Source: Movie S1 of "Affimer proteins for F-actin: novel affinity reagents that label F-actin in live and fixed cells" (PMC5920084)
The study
The authors test Affimers, small synthetic binding proteins picked from a phage library screen against F-actin, as labels for F-actin in live and fixed cells, and compare them with the existing live-cell probes Lifeact and F-tractin.

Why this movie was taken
It is one of a set of five time-lapse movies of live B16 cells, each expressing a different fluorescent actin probe. The supplementary list gives this one as eGFP-Lifeact, a 17-amino-acid yeast actin-binding peptide fused to eGFP, used as a comparison probe; the main text numbers the movies differently, so the probe is not fully certain. Single panel, greyscale; brighter means more probe. Part of a cell is in view. No drug treatment is described. Zeiss 880 Airyscan confocal, 37 °C, one frame every 10 s, 30 frames, about 4 min 50 s. Clock top left (min:s.ms); scale bar top right, 2 µm.

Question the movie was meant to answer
Which actin structures does this probe label in a live cell, and what, if anything, do they do over about five minutes?

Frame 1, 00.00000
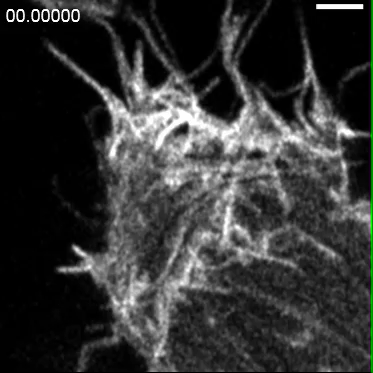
This is the margin of a B16 melanoma cell, where actin monomers assemble into filaments that other proteins organise into different structures. From other work, Arp2/3 builds branched networks that push out flat lamellipodia, fascin and formins or Ena/VASP build the parallel bundles of filopodia, and myosin II pulls on contractile bundles further in. Filaments turn over within seconds to minutes, so a probe can show a structure holding its shape while its subunits are replaced. The probe, probably eGFP-Lifeact, binds filaments reversibly but also binds monomer, so the haze in the cell body may combine unbound probe, monomer and fine cortical mesh. The movie tests which structures it reports and whether they still remodel with it bound.

At the start, F-actin is concentrated along one margin, where a thick curved bundle lies just inside the edge and many spikes several micrometres long reach outward, some forked or joined at a shared base. Thinner bundles and a looser meshwork cross the interior. The edge curves inward between spikes and has no obvious broad, smooth lamellipodium, so some spikes could be retraction fibres left by a withdrawing edge rather than growing filopodia. Only their movement over the coming frames can separate these.

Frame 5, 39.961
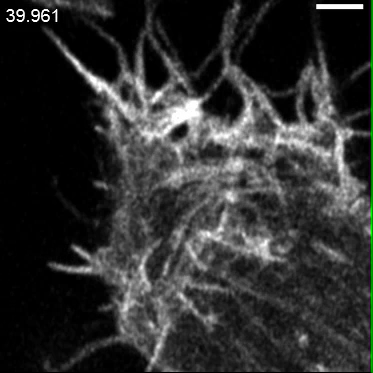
The cell is rebuilding its actin network within tens of seconds while keeping its overall layout, so the structures this probe marks remain dynamic. Just inside the margin, the thick curved bundle reshapes step by step and ends as a compact, bright mass at a spike base. Gathering of existing filaments, perhaps by myosin II or crosslinkers, and new assembly would both fit.

Outside it, a short free-ended spike has become a strand joining a neighbouring spike, probably by growing or swinging into contact. Other spikes sweep sideways, and the tip of the lower short pair extends by a few tenths of a micrometre. This weakens the idea that all are passive, taut retraction fibres, though moving bases or drift out of focus could contribute. Along the side margin, new short spikes appear as the edge pulls in slightly, so growth and exposure cannot be separated there.

Deeper in, a straight bundle shortens and dims while other bundles and a bright node form, but the broad arc behind the margin barely shifts.

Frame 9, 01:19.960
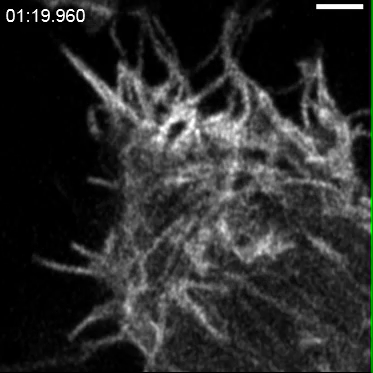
The cell is extending some spikes while withdrawing others, so the probe marks bundles that behave independently. On the side margin, the longer spike of the lower pair lengthens steadily by about 0.7 µm in 40 s, while its shorter neighbour's tip hardly moves. Drift is therefore unlikely, and growth by tip assembly, as in filopodia, fits best. Below it, a stub becomes a spike over a micrometre long within about 20 s, though tilting into focus could contribute. Meanwhile the long straight spike at the corner draws back by about a micrometre and dims.

The compact mass at the spike base was short-lived, loosening into a ring around an elongating gap. Beside it, actin fills part of the bay between spikes, probably as branched network pushing the membrane out, while the next bay deepens. Inside, the thick upright bundle breaks up and a thin arc assembles nearby, so rearranged filaments, new assembly or both may supply it.

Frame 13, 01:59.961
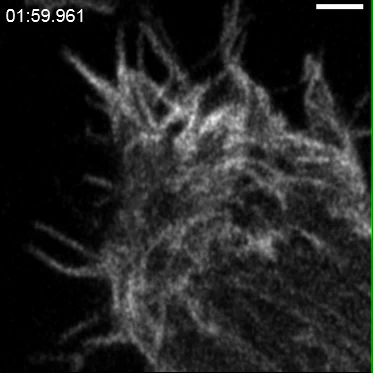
The cell keeps switching assembly from one spike to the next. In the side-margin pair the roles reverse: the shorter spike's tip advances in every frame, by about 1.8 µm in 40 s, while its longer neighbour barely gains length and bends. This strengthens the case for independently growing filopodia, probably by formin or Ena/VASP assembly at the tip. The spike below them fades and loses its visible link to the margin, through disassembly or by leaving the focal plane.

Between the spikes at the top, the cell fills in the bays. Actin spreads as a web between the paired spikes at the right and into the bay that had deepened, probably as branched network.

Behind that margin, the patchy mesh resolves into thin arcs running parallel to the edge, with a cleared zone behind them. Myosin-driven alignment would fit, but I see no clear inward flow. Deeper, the spoke-like bundles break up. The signal also dims generally, so I count changes in shape rather than brightness.

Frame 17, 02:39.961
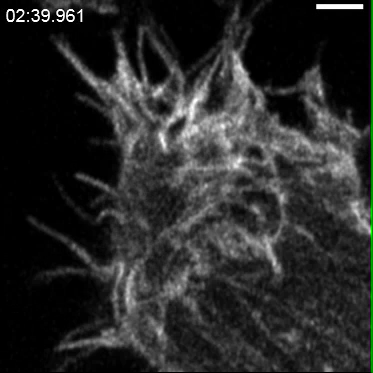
The cell is now gathering loose actin into discrete bundles, while its spikes move as semi-flexible rods. On the side margin, the longer spike of the pair, which had bowed toward its neighbour, straightens and swings away, its tip travelling over a micrometre and ending bent the other way. Most of that swing takes 10 to 20 s, fitting release of a bent bundle or movement of its base better than tip growth; in other cells, filopodia also sweep and buckle as their actin shaft twists (PMC8960877). The corner spike that withdrew earlier extends again by about 0.7 µm, so its retreat was reversible. At the lowest cluster, one spike lengthens by about a micrometre and draws alongside its fainter neighbour, a step that could lead to crosslinking, perhaps by fascin.

In the central bay, the bright band breaks into mesh while straight bundles beside it converge on the neighbouring spike's base. At the right, the web narrows, so that filling was partly transient, and the thin strand that has spanned to the next protrusion since the start stands out again.

Deeper, the bright node becomes a short rod, joined by a thin bundle curving around a cleared area. Contraction or reassembly could produce this, though the whole view is also brightening again and a focus change may exaggerate it.

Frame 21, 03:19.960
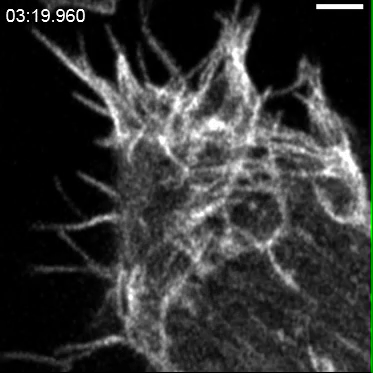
The cell is now joining its bundles into a connected framework, linking spike roots to the arcs behind the margin. Between about 02:50 and 03:10 a straight strand forms from the roots of the central spikes, runs about 3 µm inward across the arcs and meets an oblique bundle at the edge of the cleared area, then weakens slightly by 03:20. Inward assembly, sliding of existing filaments or alignment under myosin tension would all fit. Beside it, the short rod at the spike base lengthens inward by about a micrometre and also reaches the arcs. To the right, patchy mesh resolves into parallel bundles, and a loop forms against the right margin within about 20 s. Deeper, filaments close into a ring around the cleared area. A focus change probably adds to the contrast, but not to the new connections.

On the side margin, the hooked bundle opens into a straight spike over 3 µm long. Most of this takes 20 s, so unbending probably combines with growth. Its longer neighbour's tip is already moving back when the two meet at about 03:00, and ends up at the junction while the new spike carries on past it. The neighbour may be disassembling, or leaving its outer filaments with the new spike. The corner spike gains nearly another micrometre, supporting renewed filopodial growth.

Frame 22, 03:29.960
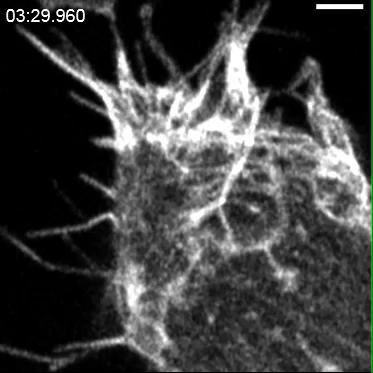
The cell strengthens the links it has just made, drawing patchy actin along the spike roots into a more continuous transverse band. The straight strand that first reached inward from the roots by 03:10 sharpens again and meets the oblique bundle and a thin strand along the ring in a three-way junction, so this is consolidation of an existing framework rather than a new one. The straight arms meeting at a sharp angle fit tension, but nothing here measures it.

The whole view brightens by about a fifth in this single step, cell-body haze and bundles alike, so a gain or focus change accounts for much of the apparent thickening. Relative to the haze, the band still gains a little, and its joined-up shape is new, while the inner framework weakens by about a tenth, including the neighbouring arcs and the ring's far side. Gathering of existing filaments by myosin II or crosslinkers could do this, as could a slightly different focal plane.

Outside, the corner spike gains about half a micrometre, and a web opens between its shaft and a thin strand beside it. A side-margin spike bends upward and appears over 1.5 µm longer, probably more by swinging into focus than by tip growth. The short rod that had reached the arcs thins.

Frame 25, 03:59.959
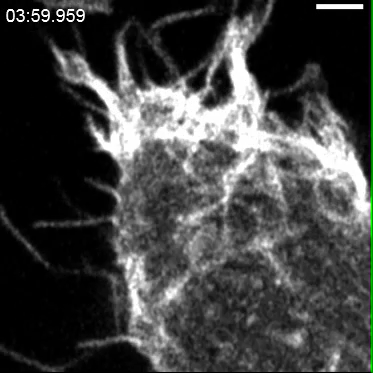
The cell is concentrating F-actin at its margin while the inner framework comes apart. Over three successive frames, the transverse band thickens, spreads into the web between the spikes and continues along the right margin, where several thin parallel arcs become one heavy bundle. Crosslinking or myosin-driven bundling of those arcs fits, with new assembly probably adding to it. The deep haze is nearly steady over these frames, so gain is not the cause, although saturation hides the amounts.

The inward strand stays straight for about 10 s, then kinks and dims a little, while the oblique bundle it joins loses about a quarter of its signal. Released tension or partial disassembly would both do this. The ring around the cleared area also breaks up, and the fine parallel filaments that crossed the cell body fade from view, either by disassembly or because the focal plane has moved.

Outside, the corner spike holds for about 10 s and then reverses, its tip withdrawing by about 1.5 µm. The web beside its shaft rounds up into a swelling over a micrometre wide, perhaps where bundled filaments splay or membrane slackens as the core shortens. The side-margin hook straightens with little net tip advance, fitting unbending, while the lowest spike shortens.

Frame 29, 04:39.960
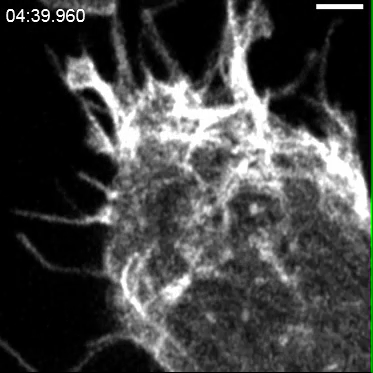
The cell is spreading its concentrated F-actin back into separate struts, so the heavy marginal band was only a transient state. Between the central spikes the band resolves into straight bundles framing open mesh, including one that edges the bay and another that runs inward to meet an oblique strand, while the right-margin band loosens only in texture. The kinked inward strand straightens into a long bundle by 04:19, then frays into parallel filaments within 20 s. Tension returning and then dropping would fit, as would loss of crosslinks.

At the corner, the spike's outer shaft disappears within 10 s and its swelling becomes a rounded knob over a micrometre wide on a thick stalk, and a similar lobe appears on the tall central spike. Collapse of a filopodial core into a small membrane ruffle would fit.

At the lower side margin the edge bulges out by roughly 0.7 µm, leaving its thick bundle behind as curved arcs. Pressure or branched assembly could push it; only a thin actin rim lines the bulge.

The straight side spike gains about 1 µm and touches its hooked neighbour, whose tip is next seen drawing back. That tip had been at or beyond the edge of the field, so its earlier movement is unknown. Bright foci form at two spike roots, perhaps new anchorage. On the right, a thin spike emerges as the web shrinks, through growth or as a retraction fibre.

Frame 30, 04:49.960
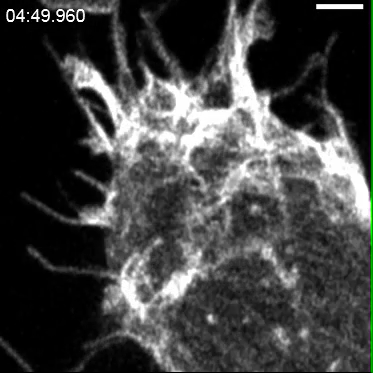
The cell is still remodelling its actin as the movie ends, thickening some struts again, so the dispersal I described was not a one-way trend. Near the central spikes, the upper strut broadens while the lower one breaks and its right part swells, fitting rebundling of nearby filaments.

On the side margin, the two spikes that touched swing apart, their tips separating from about 1 to over 2 µm. Meanwhile the focus at the straight spike's root spreads into a fan, perhaps branched network, which argues against simple anchorage. Below, F-actin appears in the bulge, favouring assembly there, though pressure may have come first. Behind it, curved arcs and the lengthening oblique bundle form a ring. At the right, the thin spike draws back about 0.7 µm and contacts its neighbour.

Overall, the probe labels spikes, webs, arcs and bundles that reshape within seconds to minutes; without another probe or an unlabelled control, its effect on those dynamics remains untested.

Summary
The margin of this B16 cell continually rearranges a shared actin network. From other work, tip assembly extends filopodial bundles, Arp2/3 builds branched webs, and myosin II and crosslinkers gather filaments. The movie shows the resulting shapes, not these proteins.

At 00:00 F-actin was concentrated in a curved bundle behind long spikes. By 01:20 that bundle had become a compact mass and then a ring, some spikes grew while the corner spike withdrew, and actin began filling a bay. Over the next 80 s neighbouring spikes took turns growing, bent bundles sprang straight, and interior mesh resolved into arcs. By 03:10 a straight strand linked the spike roots across the arcs to an oblique bundle and a ring around a cleared area. From 03:30 to 04:00 patchy actin joined into a heavy marginal band while the inner framework weakened, and the corner spike collapsed toward a rounded knob, complete by about 04:10. By 04:40 the band had partly opened into struts, and at 04:50 some were thickening again. The cell kept its overall layout while individual structures lasted seconds to minutes.

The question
The movie answers this partly. The probe, probably eGFP-Lifeact, labels spikes that behave like filopodia, webs between them, transverse arcs, thick marginal bundles, rings and interior bundles, over a diffuse haze. These structures remodel. Spikes extend, withdraw and swing (00:00 to 01:20, 01:20 to 02:00, 03:20 to 04:00), arcs, strands and rings assemble (by 03:20), and a marginal band joins up and partly disperses (03:30 to 04:50). There is no clear broad lamellipodium, so labelling of that structure is barely tested. Overall brightness falls by over a third to 02:10, recovers, and jumps by about a fifth at 03:30 in haze and bundles alike. The recovery rules out bleaching as the whole cause, and focus or gain must contribute, so shapes are safer evidence than amounts. Growth cannot always be separated from tilting into focus, or some spikes from retraction fibres. In vitro, Lifeact competes with cofilin and myosin for filaments (PMC7717565), so it could alter turnover; without another probe or an unlabelled control, this movie cannot show whether it does, or which filaments are missed.

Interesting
First, between 03:20 and 04:00 marginal F-actin joined into a band as the inner framework faded. Relative to the cell-body haze the band gained at least a tenth, returning to about its level at the start, and the inner framework lost about a sixth. This could be a contractile pulse drawing filaments outward, or local assembly. I am confident of the change in arrangement but not of the amounts, because brightness jumped at 03:30, the focal plane may have moved and the band saturates. Imaging myosin II in fast z-stacks at fixed gain, with and without blebbistatin or Arp2/3 inhibition by CK-666, would help separate these.

Second, side-margin spikes met while a neighbour's tip was drawing back, around 03:00 and 04:30. Contact might transfer filaments between bundles or promote disassembly. But in the first case withdrawal had begun by the time they met, and in the second the tip had been at the edge of the field, so contact as a trigger is weakly supported. Scoring many contacts in three dimensions with membrane and fascin markers would show whether withdrawal follows contact more often than chance.

Third, filaments surrounded a cleared area roughly 2.5 µm wide at 03:20, and traces remained at 04:50. The cortex may be bending around an organelle or macropinosome, or tension may be opening a hole in the mesh. The ring is clear, its content unknown. Fluid-phase dextran, organelle dyes and laser cutting of the ring would test these.

